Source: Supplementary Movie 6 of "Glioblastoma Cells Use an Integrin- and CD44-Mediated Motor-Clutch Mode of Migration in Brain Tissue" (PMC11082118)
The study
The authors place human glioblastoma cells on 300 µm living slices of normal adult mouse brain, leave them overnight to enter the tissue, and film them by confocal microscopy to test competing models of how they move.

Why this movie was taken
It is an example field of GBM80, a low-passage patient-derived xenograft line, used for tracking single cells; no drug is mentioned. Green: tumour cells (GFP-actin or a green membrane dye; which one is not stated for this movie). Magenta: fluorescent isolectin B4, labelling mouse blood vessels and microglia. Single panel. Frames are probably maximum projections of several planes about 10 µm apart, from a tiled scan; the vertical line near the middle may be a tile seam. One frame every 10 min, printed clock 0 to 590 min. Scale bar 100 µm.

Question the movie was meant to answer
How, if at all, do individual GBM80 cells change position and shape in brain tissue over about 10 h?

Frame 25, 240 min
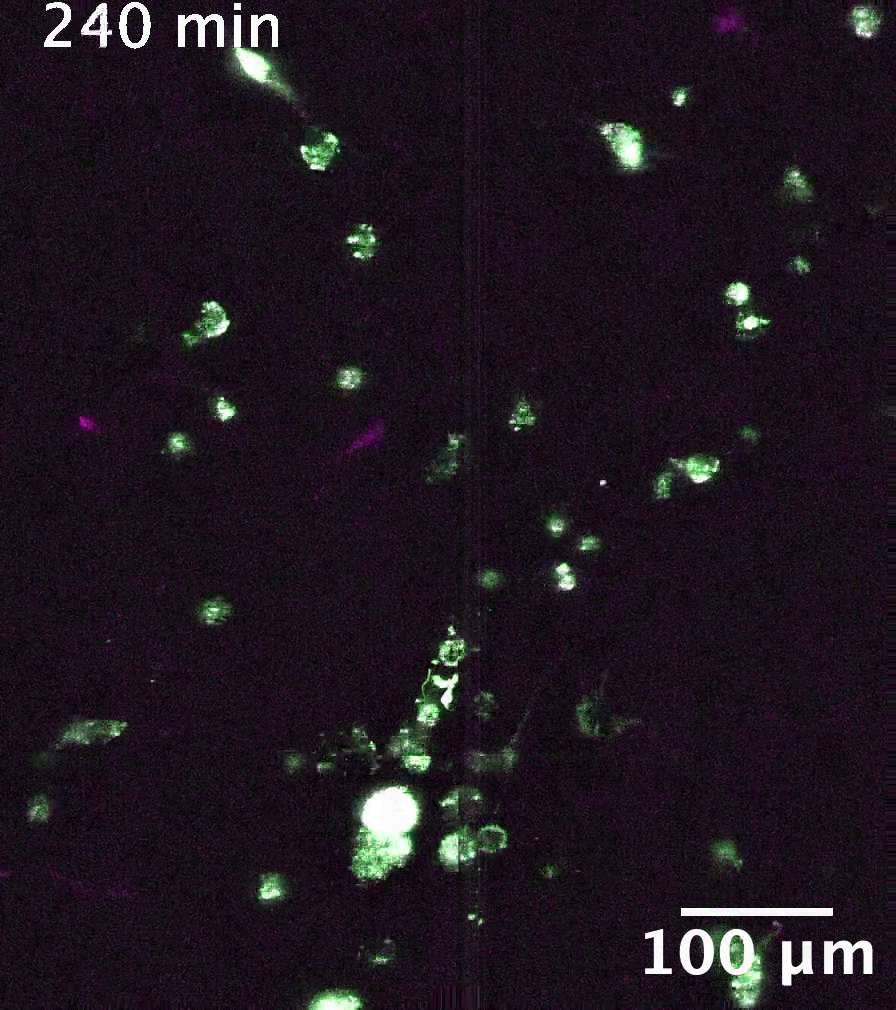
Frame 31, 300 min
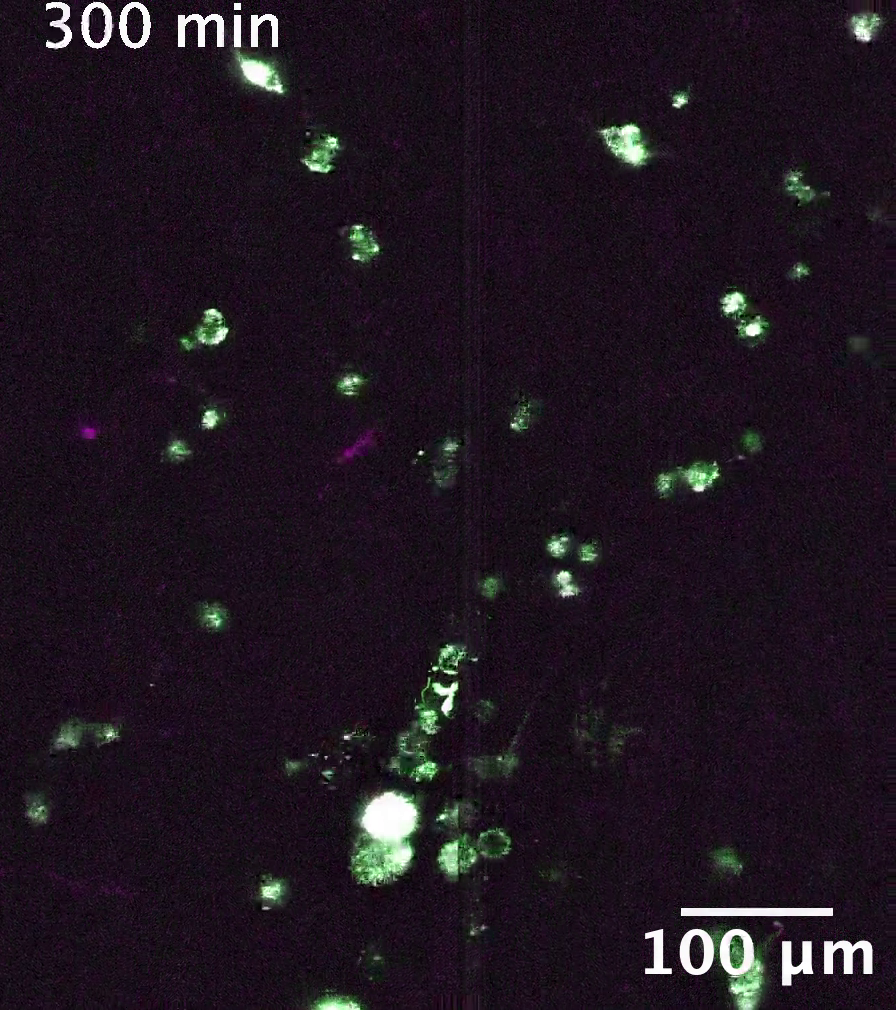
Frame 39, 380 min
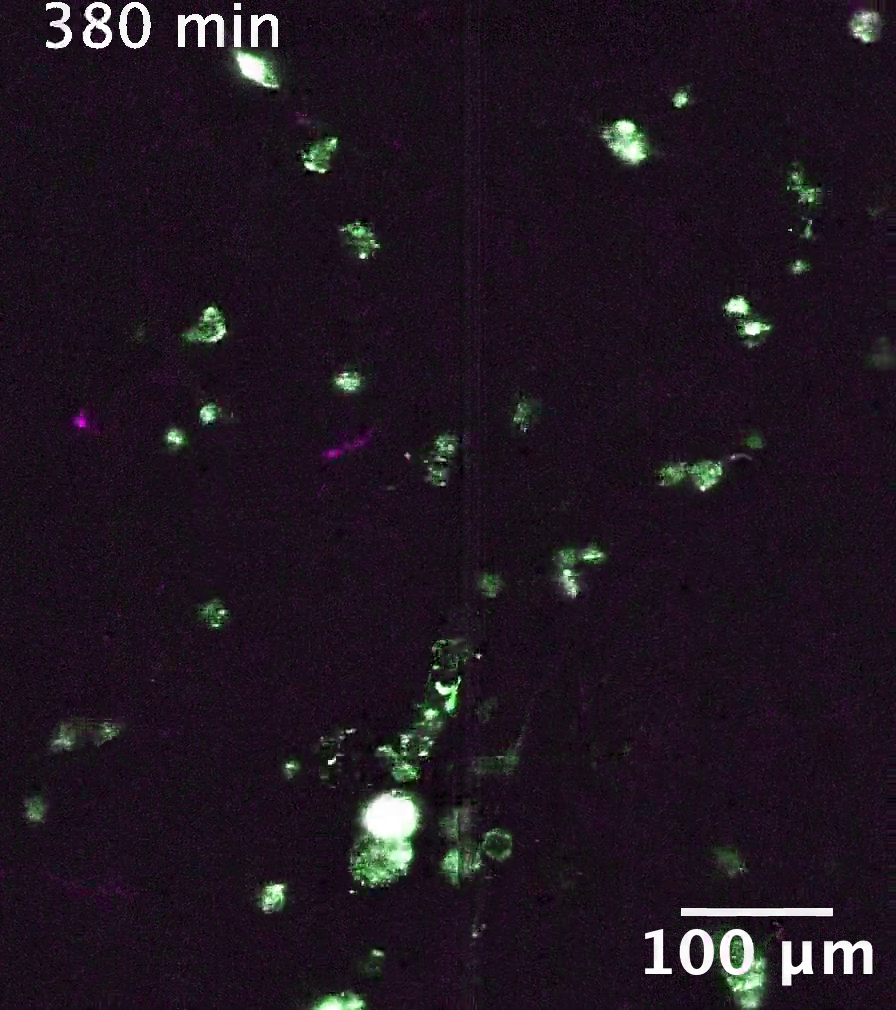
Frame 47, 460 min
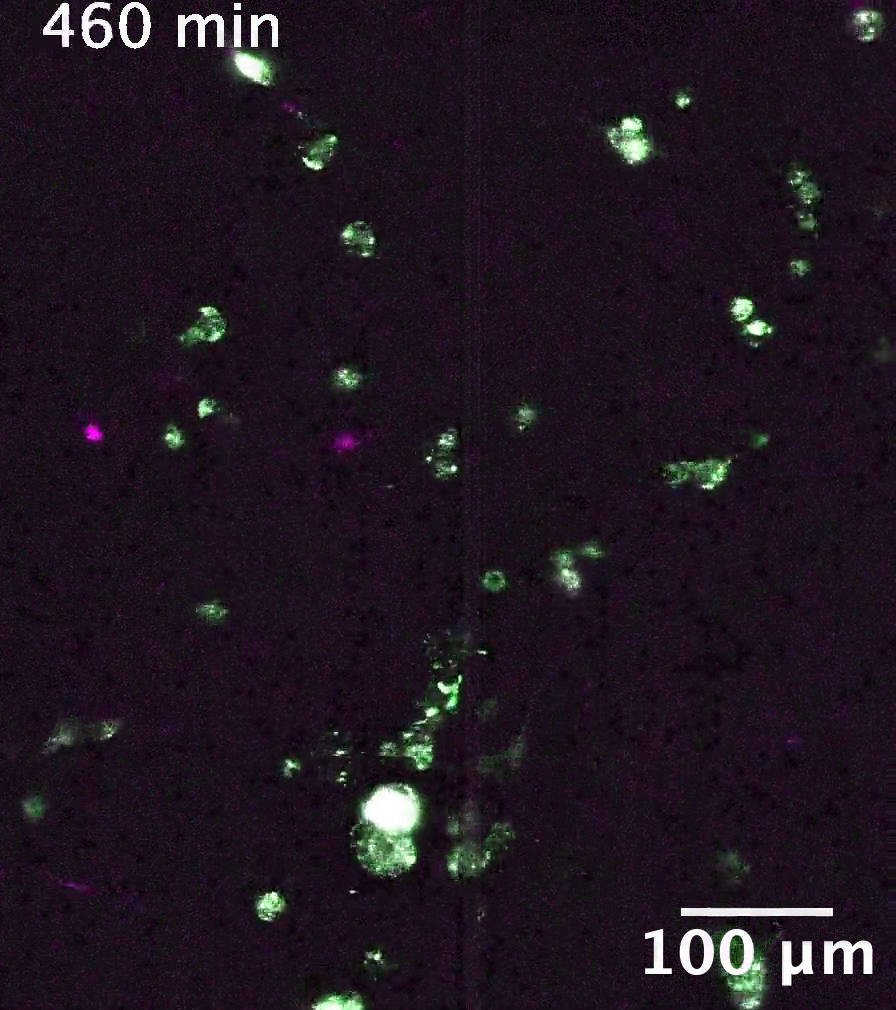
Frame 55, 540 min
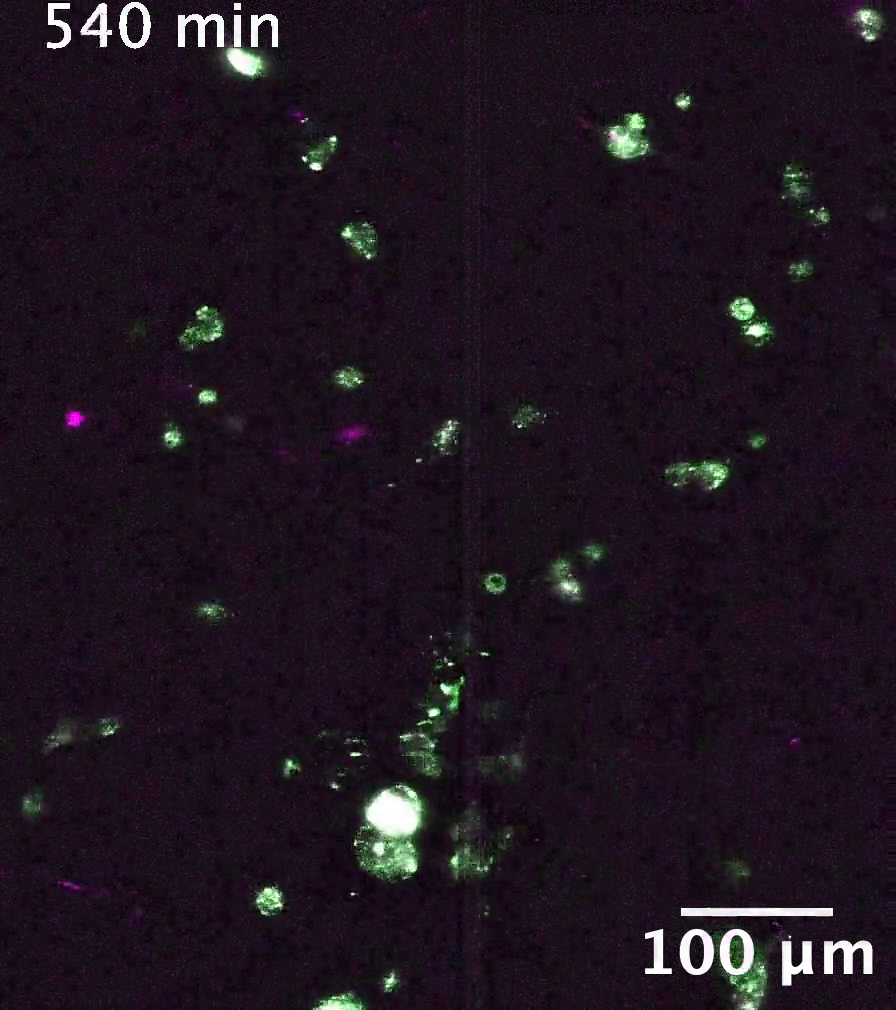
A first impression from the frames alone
An isolectin-positive thread lies along the top cell's track after its rear strand is lost. Seen: around 210-260 min the rear strand includes a faint isolectin-tinted segment. After the tumour-label strand has gone (about 300 min), a thin broken isolectin-positive thread shows in the same gap from about 370 min and is still there at 590 min, roughly along the cell's path. The notes recorded the strand as lost and said too few vessels showed to test guidance. Inference: the best migrator may have followed a capillary or microglial process hidden by its own bright signal. Alternatives are a microglial process entering the vacated track, or membrane left by the cell and bound by lectin or taken up by microglia. Each would change the reading of why this cell moved so well. The thread is faint, and bleed-through was suspected earlier, although bleed-through should fade with the tumour label rather than outlast it.

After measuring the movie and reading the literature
A small host-tissue spot, not a thread
After one tumour cell moved on, a small spot of the dye that marks mouse blood vessels and microglia was seen beside its old path, but it is a dot about 10 µm wide rather than a thread, its closeness to the path could be chance, and it cannot show what guided the cell.

First, what cannot be tested. The file has no z-planes, no raw isolectin channel and no second marker, and tumour glow covers the site in about frames 4-13. Whether the signal preceded the cell, what it is, and whether it guided the cell all remain untested. This is one gap beside one GBM80 cell.

The spindle-shaped cell moves about 60 µm away from a rounded neighbour. The first reader saw an isolectin-positive thread in the space it left.

There is real magenta signal. From frame 39 (380 min) to frame 59 it stands 6 to 19 robust standard deviations above background, and it is still there in frame 60. Tumour pixels carry about half as much red as green; this signal carries little green, so it is not bleed-through. Its negative correlation with the neighbour's label is mostly shared trend and is weak support.

As displayed it is not a thread but a dot of about 7 by 10 µm, next to separate tumour-label specks. It lies 6-7 µm off the first 40% of the path. Its weak long axis is near the path direction, which keeps a short vessel piece possible. The 210-260 min tint is weak, and background peaks match it. From about frame 25 to 38 the codec freezes faint colour, as a known vessel shows, so the time of appearance cannot be read.

Is closeness to the path special? Of six magenta foci in the last 80 min, three had little early signal, and one of those three, this dot, lies on ground once covered by tumour glow. That ground is 7.7% of the clear area, giving about 0.21 by chance. Another late dot is 90 µm from any tumour cell.

In two of five other movies a vessel line is visible beside or behind a displaced cell. In one of five, Movie 3, a similar dot appears among U251 cells in line with a vessel. That counts for a vessel and made me raise its share.

The best explanation is a small host element, microglial or vascular, near the path (about 75%; inferred). Lectin-stained tumour membrane is less likely, since human cells generally lack the sugar IB4 binds (established knowledge).

The paper labels magenta as vasculature and microglia and shows cells following and pulling vessels; all six figures were viewed and none shows this cell with isolectin. Earlier work found equal U251 motility on and off vessels. What is left as new is one unidentified dot.

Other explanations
Probabilities 1 and 2 are parts of the 75% above.
1) Vessel that guided the cell, hidden by its glow (about 14%). FOR: vessels lie beside or behind displaced cells in Movies 2 and 4; in Movie 3 a compact dot like this one appears in line with a vessel; the dot's weak long axis is near the path direction. AGAINST: no line seen in the gap or ahead of the cell; dot beside only the first 40% of the path; absence of a line is weak evidence because faint chroma freezes.
2) Microglial process entering the vacated space (about 10%). FOR: shifting, brightening dot. AGAINST: arrival is not shown; chance probability of the position is about 0.21.
3) Tumour membrane left behind and lectin-bound or eaten (about 8%). FOR: tumour-label specks next to the dot, some green in frames 51, 53, 58 and 60. AGAINST: almost no green in frame 55; human cells generally lack the alpha-galactose bound by IB4 (established knowledge, not tested here).
4) Bleed-through (under 3%): colour ratios exclude it.
5) Codec artefact (about 5% for the late dot, about 40% for the frame 22-26 tint): coloured blocks occur elsewhere, but the late dot is well above field noise.
The rest is unassigned.

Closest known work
Nearest opened: PMC6818150 (passages read): U251 GFP-actin cells in mouse brain slices with IB4-Alexa 568, perivascular and televascular cells compared; motility did not differ (p = 0.19), 44% invaded without close vessel association, and vessels relaxed away from the trailing edge. Same preparation and stain; differs in cell line and does not describe a dot beside a vacated track. It weakens the idea that a vessel would explain better migration. PMC11082118 (source, opened): cells follow and pull vessels. Not opened, abstract openings only: PMC10776844 (xenografted human GBM cells migrate locally along vessels), PMC7012982 (vessel co-option review), PMC7617726 and PMC11473597 (migrasomes). Left as new: only one unidentified dot beside one GBM80 cell's path, with no biological claim attached.

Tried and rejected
Bleed-through: rejected by colour ratios; the negative correlation was weakened on recheck because it is mostly trend. Continuous thread: not supported by shape and separate channel views. Frames 27-38 as true absence: rejected, as a known vessel also freezes. Signal before the cell: blocked by glow; in clear background of frames 1-16 an added dot of 26 grey levels is found 293 of 320 times, so noise alone would not hide it. My first-draft claim that the dot does not look like anything a guiding vessel gives: withdrawn, because Movie 3 shows a similar dot in line with a vessel. Link to the track beyond chance: not supported, about 0.21. Stage drift: estimates mostly within about 2 px after frame 20, smaller than the dot's shifts.

